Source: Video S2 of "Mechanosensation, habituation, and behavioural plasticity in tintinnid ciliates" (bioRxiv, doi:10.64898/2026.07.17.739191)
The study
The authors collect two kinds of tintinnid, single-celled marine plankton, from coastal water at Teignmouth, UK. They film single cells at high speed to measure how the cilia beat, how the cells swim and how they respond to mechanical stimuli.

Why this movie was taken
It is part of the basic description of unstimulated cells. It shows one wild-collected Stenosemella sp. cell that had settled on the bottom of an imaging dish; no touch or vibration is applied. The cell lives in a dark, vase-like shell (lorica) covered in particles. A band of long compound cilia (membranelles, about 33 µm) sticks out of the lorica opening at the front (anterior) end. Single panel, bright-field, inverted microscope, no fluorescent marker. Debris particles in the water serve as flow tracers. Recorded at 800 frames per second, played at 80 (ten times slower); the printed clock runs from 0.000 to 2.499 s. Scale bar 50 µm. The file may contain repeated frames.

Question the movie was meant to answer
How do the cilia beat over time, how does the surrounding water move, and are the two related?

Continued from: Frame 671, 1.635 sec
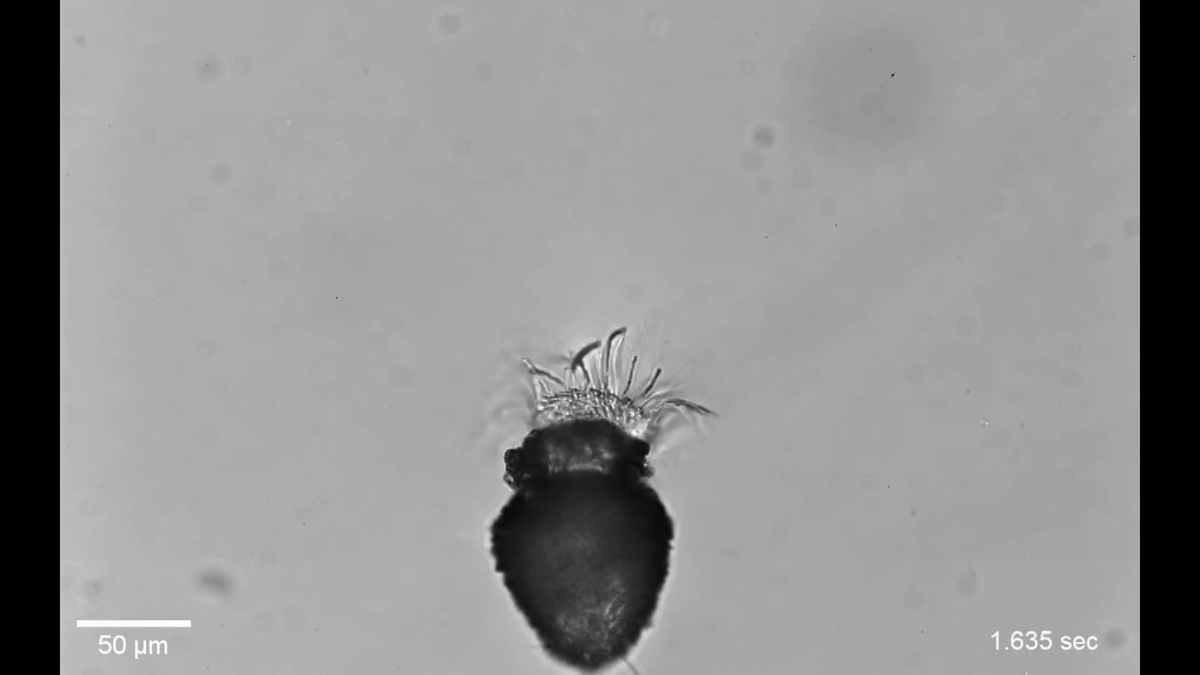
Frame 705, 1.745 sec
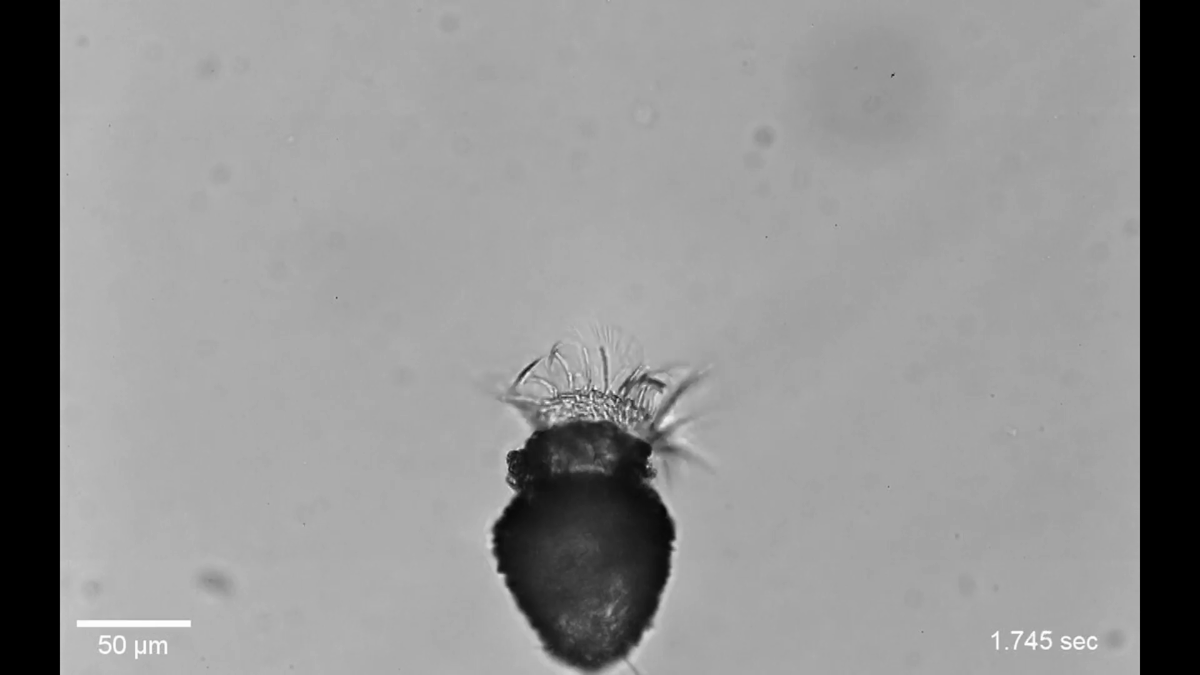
The Stenosemella repeats its beat almost blade for blade in consecutive cycles, giving a direct single-beat measure of about 31 Hz. The ring is nearly identical at 1.635 and 1.667 s, and again at 1.694 and 1.726 s, both 0.032 s apart. Twice that rate is unlikely, because the fold shifts markedly from 1.694 to 1.709 s, when it should almost repeat. Such stereotypy suggests that the dynein-driven bending and the coupling between membranelles vary little from beat to beat.

Arranged by phase, the fold again crosses the mouth in the direction already inferred. By 1.745 s blades fold at both sides, about 50 µm apart, as a new wave starts before the old one finishes.

The bright outlying tracer, now about 185 µm from the ring, slows to roughly 120 µm/s, while the speck ahead and to one side keeps approaching at about 75 µm/s. The steady beat therefore coexists with different local flow speeds, consistent with distance from the ring setting them.

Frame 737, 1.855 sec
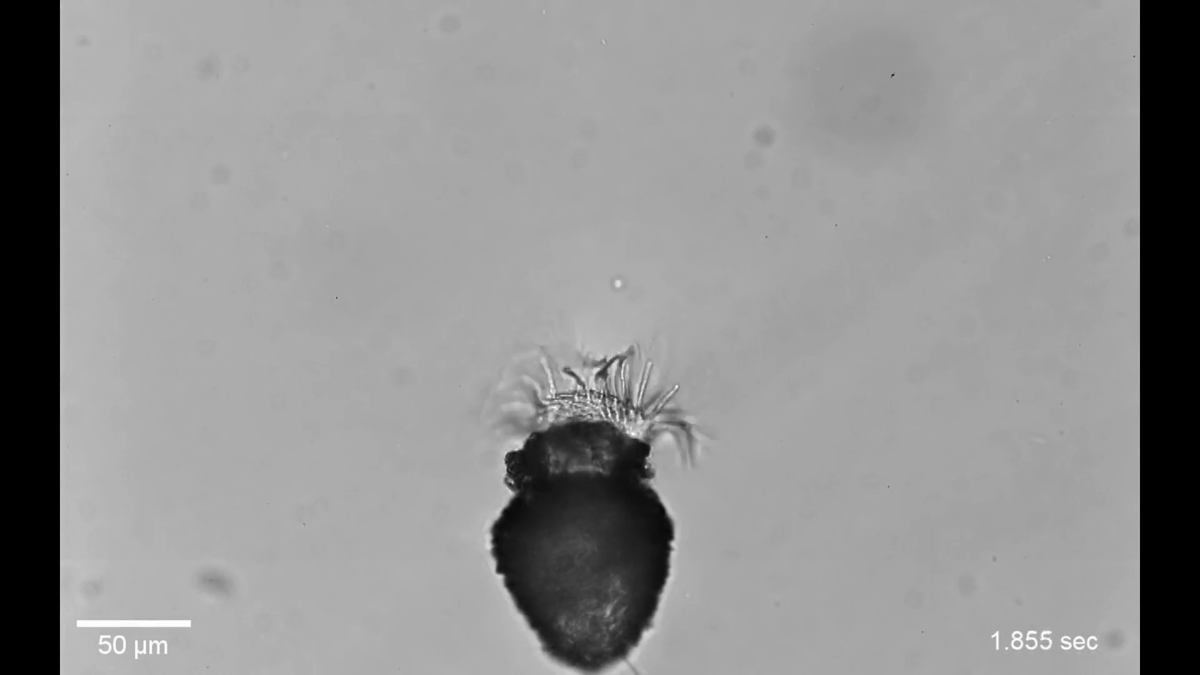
The Stenosemella is drawing in a stream of water that speeds up as it nears the mouth, the clearest view yet of its feeding current. A tracer almost straight ahead of the ring moves in along the cell's axis, covering about 75 µm in 0.11 s. It accelerates from roughly 550 to 800-900 µm/s and ends about 30 µm short of the blade tips. Its speed rises across some three beats with no clear pulse, although sampling this coarse could miss one.

The membranelles do not speed up to cause this. The ring has nearly the same posture at 1.745 and 1.843 s, three beats apart at about 31 Hz, and phase order again gives the same wave direction. The tracer is therefore probably entering faster parts of a nearly steady flow. It outpaces the earlier inflow tracers, perhaps because it lies closer to the axis or farther from the dish floor, which slows water near it; its sharpening focus suggests some movement in depth too. Capture has not been seen.

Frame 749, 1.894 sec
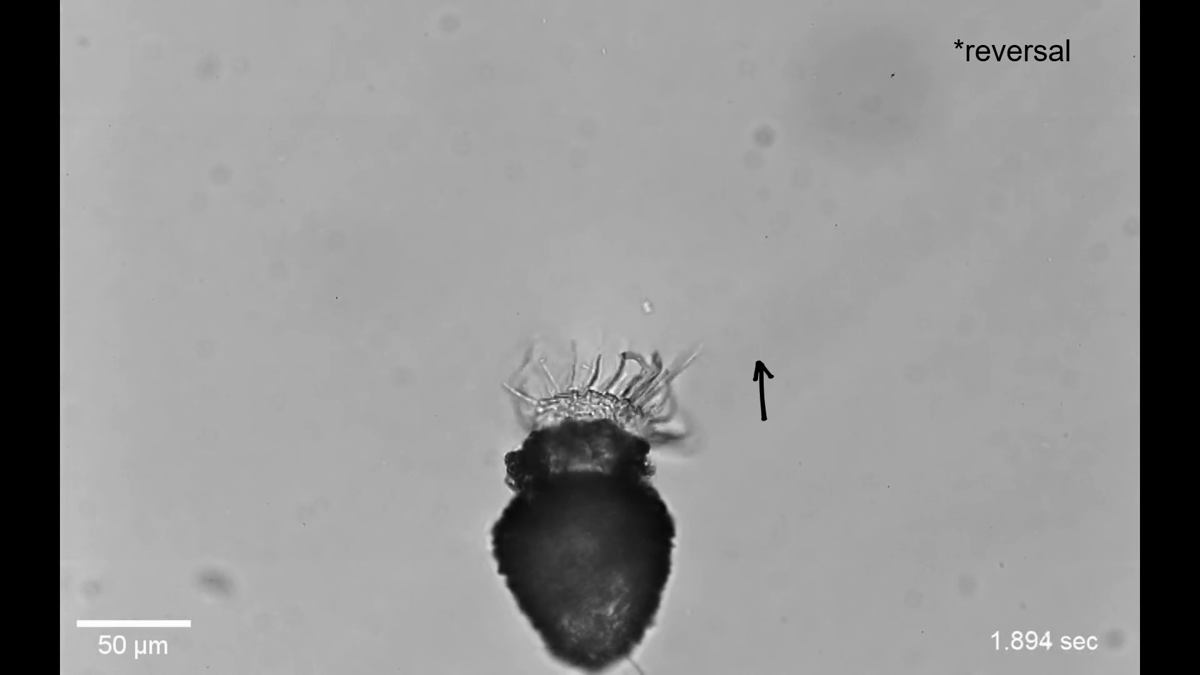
The Stenosemella has just broken its steady rhythm in what the authors label a "reversal", and the water responds within milliseconds. The incoming tracer approaches at about 800 µm/s until 1.873 s, nearly stalls by 1.883 s about 10 µm from the nearest visible blade tips, then jumps roughly 9 µm back by 1.889 s, before returning about 4 µm inward. It also changes focus, so some of this motion is in depth. The change is not confined to this particle: most of the other tracers in view, including those beside the flanks, also stop following the feeding circulation and begin to move the other way by about 1.89 s.

The fold crosses the mouth normally until 1.883 s. At 1.889 s the blades stand long and nearly straight, with flank blades swung forward; by 1.894 s hooked blades lie off-centre. In other ciliates, calcium entering through voltage-gated channels reorients the power stroke [PMC4588038]; that is probable here, but unmeasured. No stimulus was applied. The particle came close enough that contact with fine, unresolved blade tips could have provoked the switch, but it could equally be spontaneous; another tintinnid is described as twitching back at obstacles [PMC6055699].

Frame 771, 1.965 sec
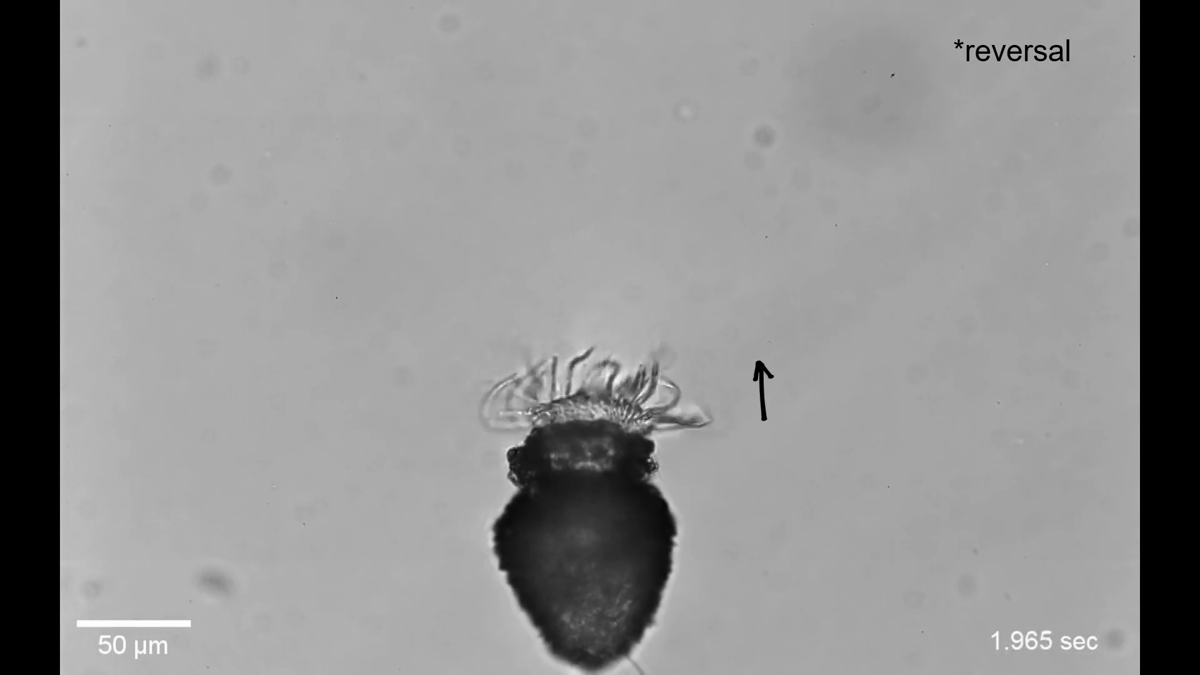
The Stenosemella is now in a full reversal: its membranelles push water forward, away from the mouth, instead of drawing it in. The tracer leaves along the cell's axis, covering about 87 µm in 0.07 s. It accelerates from about 850 to 1600-1750 µm/s by 1.919-1.931 s, then slows to about 1000 µm/s roughly 100 µm from the blade tips, probably because the jet spreads. Tracers beside the flank that curled back by the collar now move toward the cell at about 180 µm/s, where they had moved away, so the whole circulation has switched.

The ring has neither stopped nor withdrawn. Its beat has jumped from 31 Hz to about 46-48 Hz: similar postures recur at 1.931 and 1.953 s, 22 ms apart. Flank blades form broad outward loops or upturned hooks, consistent with a redirected power stroke, but the wave direction is unresolved. From about 1.91 s the collar's inner markings slide about 4 µm forward while its outline stays almost fixed, so the reversed thrust has probably tipped the held cell and lorica by several degrees.

In other ciliates, raised ciliary calcium can reverse the stroke [PMC4588038], so a calcium signal is plausible. The jet could help reject particles; in a free cell it would drive backward swimming.

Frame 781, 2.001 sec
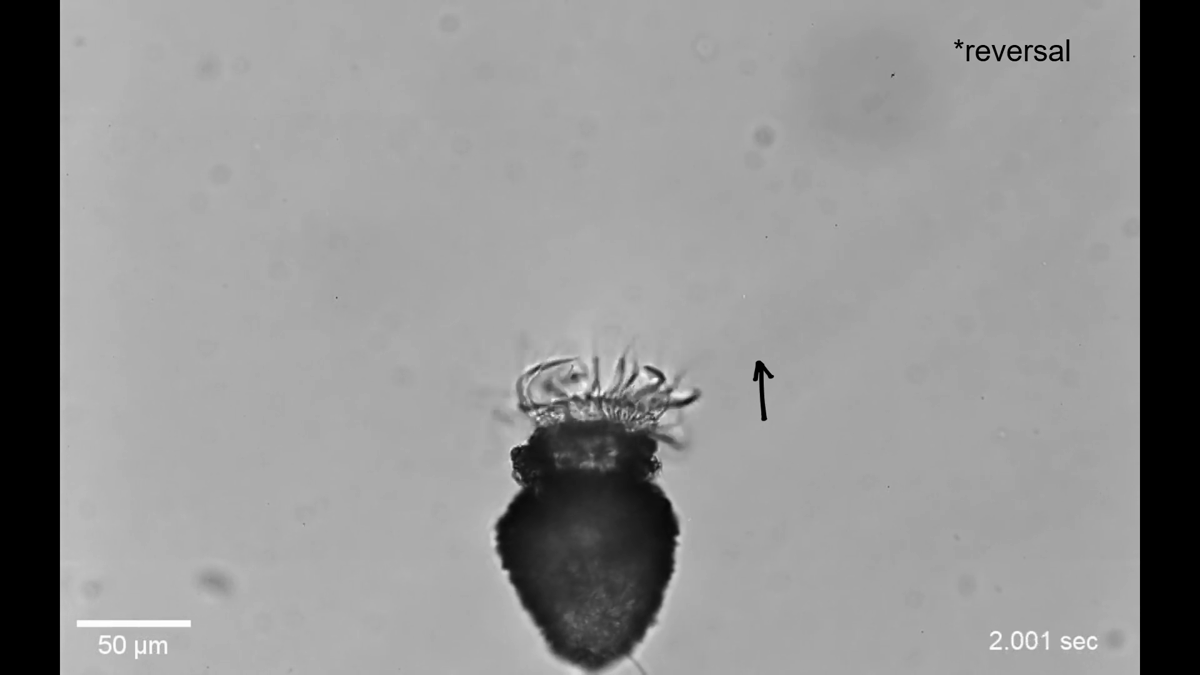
The Stenosemella sustains its reversal, and the returning water is now visible: it is drawn forward along the lorica and expelled ahead of the mouth. A faint speck beside the lorica wall moves about 13 µm toward the ring between 1.974 and 2.001 s, near 480 µm/s. Earlier, water ran backward there at about 410 µm/s, so the whole circulation has probably switched direction, not just the flow at the mouth. The expelled tracer continues forward and veers off-axis at roughly 800 µm/s, still slowing as the jet spreads.

The ring nearly repeats its posture at 1.965 and 1.985 s, while 1.974 s resembles both 1.994 and 2.001 s. This fits a period of 22-25 ms, or about 40-45 Hz, so the faster beating persists. Broad loops at the flanks recur with it, suggesting an organised reversed stroke; wave direction remains unresolved. If calcium drives this state, it has probably not yet been cleared.

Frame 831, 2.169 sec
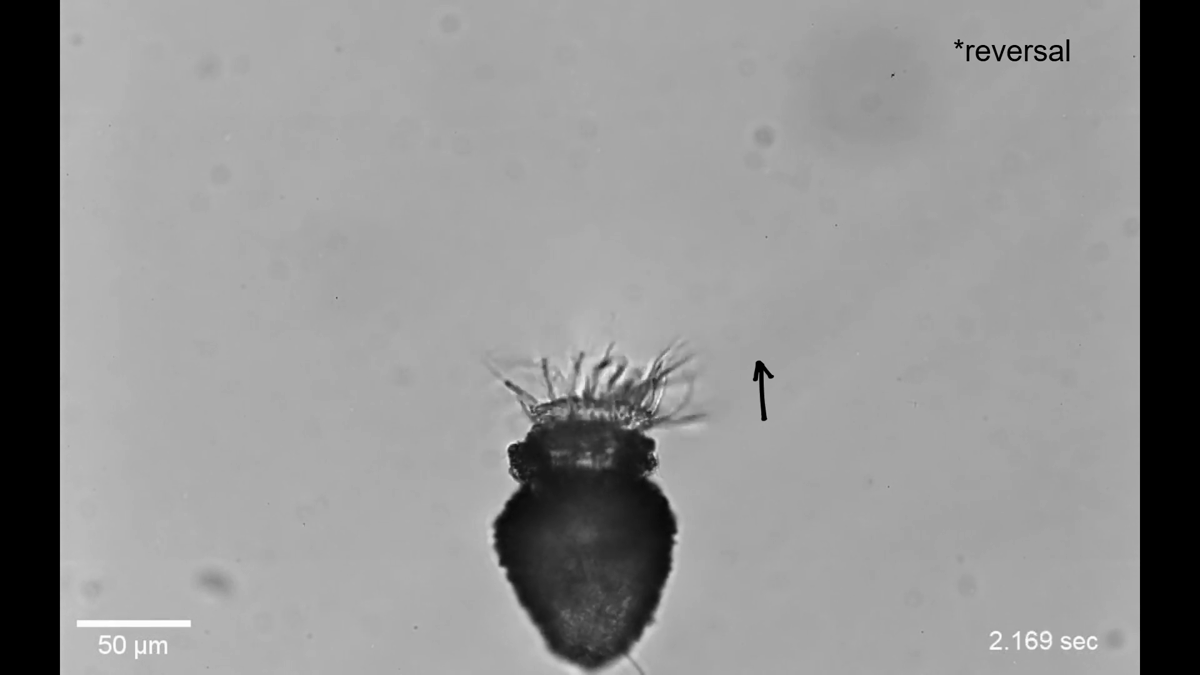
The Stenosemella is already coming out of its reversal, although the authors' mark stays until 2.169 s. Its beat falls from about 42 to about 36 Hz: the ring nearly repeats at 2.001 and 2.025 s, 24 ms apart, and at 2.081 and 2.107 s, 26 ms apart. The outward flow fades with it. A tracer roughly 125 µm ahead and to one side moves away at about 600 µm/s near 2.03 s, slows through 440 and 270 µm/s, and stops by about 2.15 s. Ahead of the mouth and beside one flank, tracers then begin to creep in the feeding direction. Beside the flank that had curled back by the collar, water still runs toward the cell at about 150 µm/s.

Over the same time, blades looping over the mouth give way, by 2.144 s, to straighter, outward-splayed ones. Flow ahead of the mouth turns while the ring still beats faster than its 31 Hz feeding rate, so stroke shape and direction, more than rate, probably set which way the water goes. A graded fall in ciliary calcium could explain the gradual return, but is not measured. The cell stays extended, so this reversal still involves no withdrawal.

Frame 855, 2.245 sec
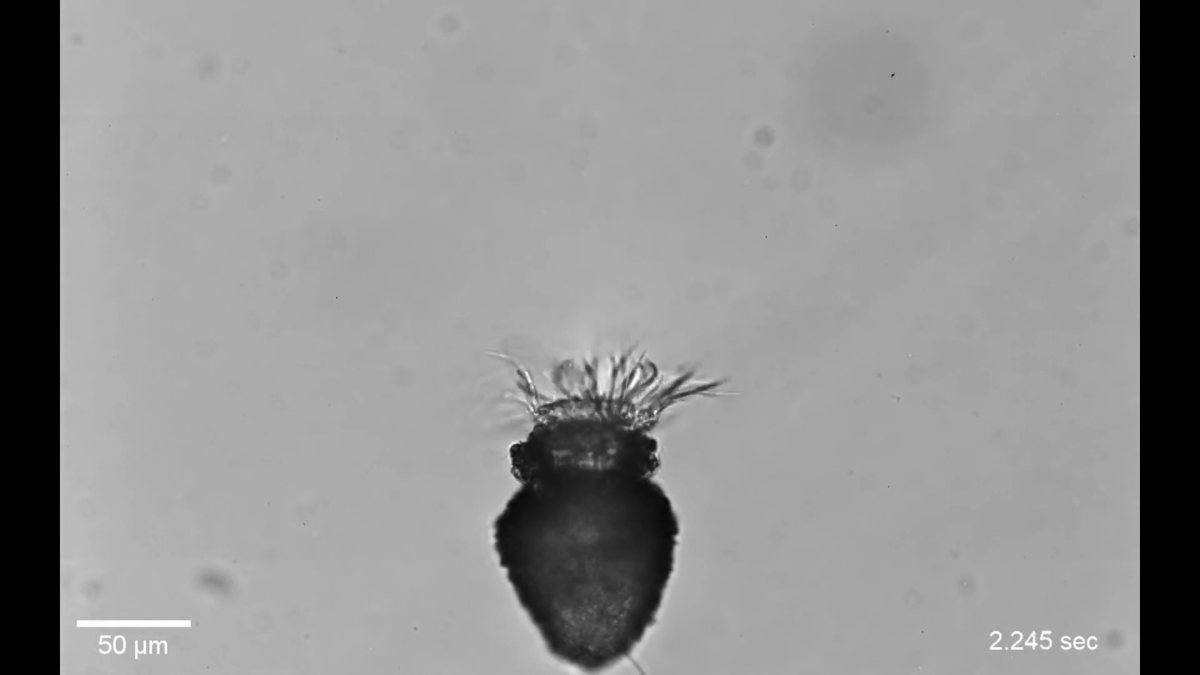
The Stenosemella has left its reversal on one side before the other. Tracers ahead of the mouth now move in at about 150 µm/s and those beside one flank drift outward, about 40% of the feeding strength. Beside the flank that had curled back by the collar, water still runs toward the cell, slowing from about 120 to 75 µm/s. The membranelles may regain their feeding stroke unevenly around the ring, or the tipped cell may be steering its current; the view cannot separate these.

The beat is about 34-35 Hz, still above 31 Hz. The ring takes nearly the same posture at 2.191 and 2.221 s, one beat apart, and similar ones at 2.184 and 2.245 s, two beats apart. The authors' reversal mark disappears after 2.169 s. Calcium pumps or buffering may be clearing the ciliary calcium that probably redirected the stroke, but calcium is not measured here. The cell stays extended, and hooked blades still shift across the mouth between 2.184 and 2.191 s, so neighbours remain coordinated without a pause.

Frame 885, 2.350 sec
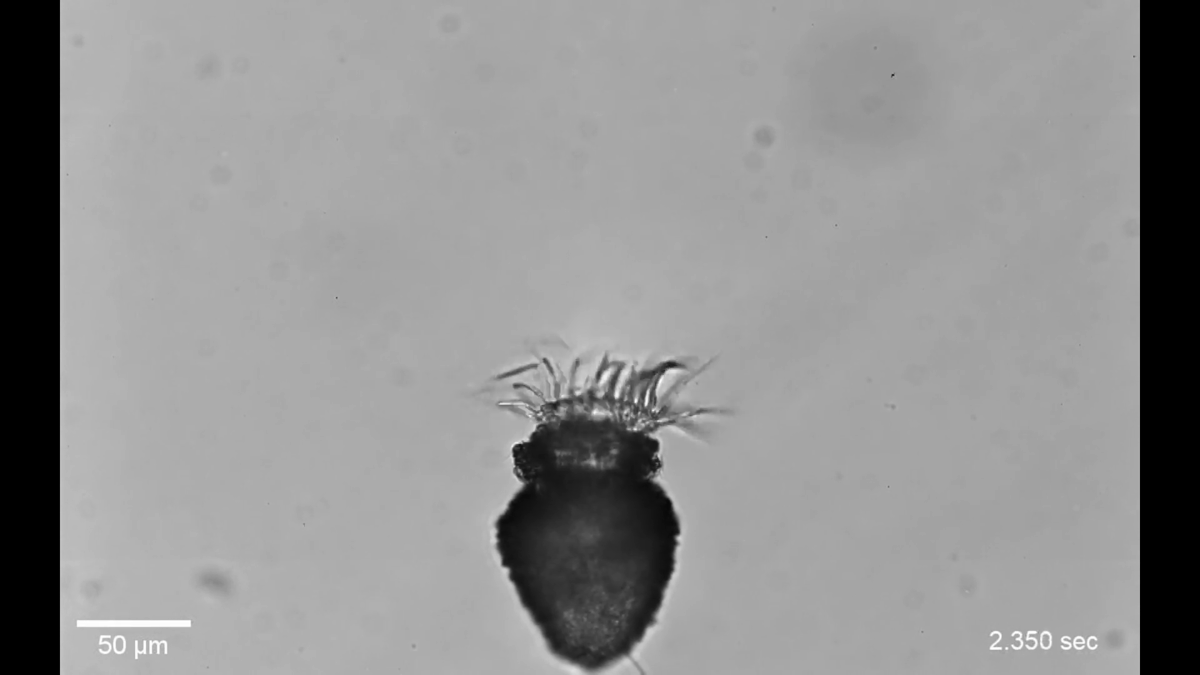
The Stenosemella is rebuilding its feeding current, and the last reversed water turns. Ahead of the mouth, one tracer speeds up toward the cell from about 170 to 260 µm/s, and flow there and beside one flank is nearly half its original strength. Beside the flank that had curled back by the collar, about 140 µm away, water keeps creeping toward the cell until about 2.28 s, then starts to drift outward.

The beat slows from about 35 to 32.5 Hz, close to the feeding rate: the ring repeats after 26 ms at 2.265 and 2.291 s, and after 31 ms at 2.319 and 2.350 s. Closed loops over the mouth at 2.245 s give way to a more evenly graded fan by 2.334 s, which suggests the power stroke is regaining its feeding orientation, probably as ciliary calcium falls. The current therefore recovers later than the beat rate. The ring does not yet look as it did before the reversal, partly because the cell is still tipped. It stays extended, so recovery involves neither pause nor withdrawal.

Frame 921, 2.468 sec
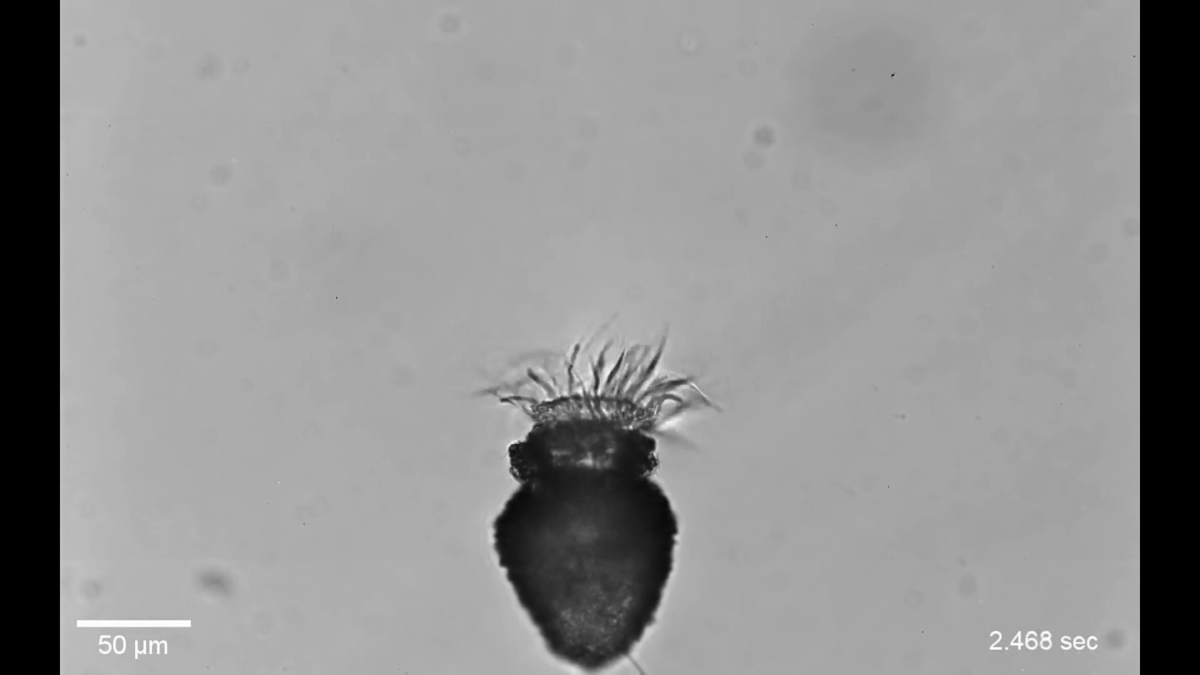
The Stenosemella has settled back close to its feeding rhythm, so the reversal was a temporary switch between two beating states. The beat is now about 31-32 Hz, falling to about 30: the ring takes nearly the same posture at 2.373 and 2.405 s, one beat apart. The long, straight blades at 2.426 s mark a phase of this cycle, not a new reversal.

The feeding current strengthens although the rate hardly changes. Tracers ahead of the mouth approach at about 260 µm/s on average, one of them speeding up beyond 300 µm/s as it nears the cell, and flow there and beside one flank reaches its original strength or nearly so. Beside the flank that was last to recover, specks drift outward at only about 30-50 µm/s, well below their speed before the reversal. Calcium entry and clearance remain the likely, unmeasured cause. The collar shifts only 1-2 µm sideways and the cell stays extended, but it is still tipped and the old sharply folded wave across the mouth has not reappeared.

